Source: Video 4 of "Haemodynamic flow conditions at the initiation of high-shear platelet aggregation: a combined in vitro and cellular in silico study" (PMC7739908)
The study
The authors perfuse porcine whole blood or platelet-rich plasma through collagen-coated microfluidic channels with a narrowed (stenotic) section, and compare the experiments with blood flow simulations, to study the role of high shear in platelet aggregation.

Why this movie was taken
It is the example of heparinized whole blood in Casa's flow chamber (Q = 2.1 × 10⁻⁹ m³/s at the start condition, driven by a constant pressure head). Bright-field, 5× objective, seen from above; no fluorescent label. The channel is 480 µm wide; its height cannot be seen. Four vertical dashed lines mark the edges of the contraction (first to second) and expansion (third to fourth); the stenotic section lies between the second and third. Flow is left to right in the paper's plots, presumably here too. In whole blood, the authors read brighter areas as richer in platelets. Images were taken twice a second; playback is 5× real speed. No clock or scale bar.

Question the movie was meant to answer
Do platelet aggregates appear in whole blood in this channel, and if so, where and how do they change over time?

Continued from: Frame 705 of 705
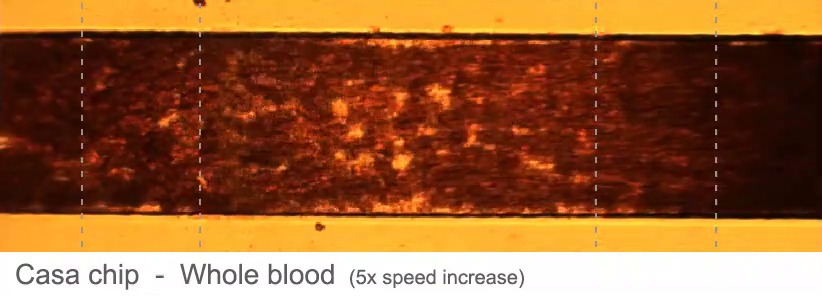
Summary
Heparinized pig blood flows over collagen, where platelets captured from high-shear flow should build deposits that displace light-absorbing red cells. The molecular steps (VWF–GPIb capture, αIIbβ3 linking) are known from other work and not visible here. Each new camera image (0.5 s) lasts 2.5 movie frames, so one frame is 0.2 s and the movie covers about 141 s.

Until about frame 151 (30 s), blood replaced priming fluid. Cell-poor margins repeatedly opened and closed, probably through uneven supply, before red cells reached both walls. By frames 295–323 (59–65 s), faint patches held position in the stenosis. By frame 409 (82 s), they were elongated islands, densest near its entrance. They thickened and joined by frame 495 (99 s), then formed a nearly continuous barrier by frame 581 (116 s). Blood upstream became speckled and slowed from about 75 µm/s to 5–7 µm/s by frame 705 (141 s). The barrier stayed in place, while pale pockets formed in the creeping blood and drifted with it.

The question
The movie answers largely yes. Platelet aggregates probably do form: pale deposits persist, grow and join while blood passes (frames 323–581), which flicker or drifting red-cell clumps explain poorly. They lie on the roof or floor along much of the stenosis and grow fastest just inside its entrance, where they join and stay to the end. The timing fits the 58–82 s lag published for whole blood in this chamber (PMC7596481). In the study's platelet-rich-plasma film of the same chamber, deposits also concentrate at the entrance.

Three things limit the answer. No label identifies platelets. The bright clumps of frames 619–705 move with the blood and are probably plasma gaps among clumped red cells, not aggregates; early bright margins (frames 65 and 87) were cell-poor fluid. Near-opaque blood outside the stenosis could hide deposits. Blood is still creeping at the end, so near-occlusion is shown but full occlusion is not.

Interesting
1. The entrance barrier holds while blood leaks past it. Its texture does not shift in frames 581–705, although blood on both sides moves. The published condition with this flow is a 70 mm blood head, about 0.7 kPa (PMC7596481), below the 4.6 kPa strength measured for shear-formed pig platelet clots (PMC11106319). Stability: fairly sure; cause: a guess. Test: raise the pressure stepwise with labelled platelets and fibrin, with and without αIIbβ3 blockade, while recording flow.

2. Blood becomes coarsely speckled as the barrier closes, first upstream (frames 529–581), then beyond it. Whole blood in the study's other chamber does the same, so red cells probably clump as shear falls and leave plasma gaps; the barrier may also pass plasma more easily than red cells. Speckling: sure; identity: fairly sure. Test: label platelets, then stop flow mechanically without aggregation, using washed red cells as a non-clumping control.

3. Visible deposition lags the first blood by roughly 55 s and full-width filling by about 30 s (frames 151–295), then accelerates. Capture may need VWF to accumulate first, each deposit may recruit more platelets, or early layers may simply be undetectable. Lag: moderately sure, since dense blood hides thin deposits. Test: image labelled VWF and platelets, pre-coat with VWF, and block GPIb.

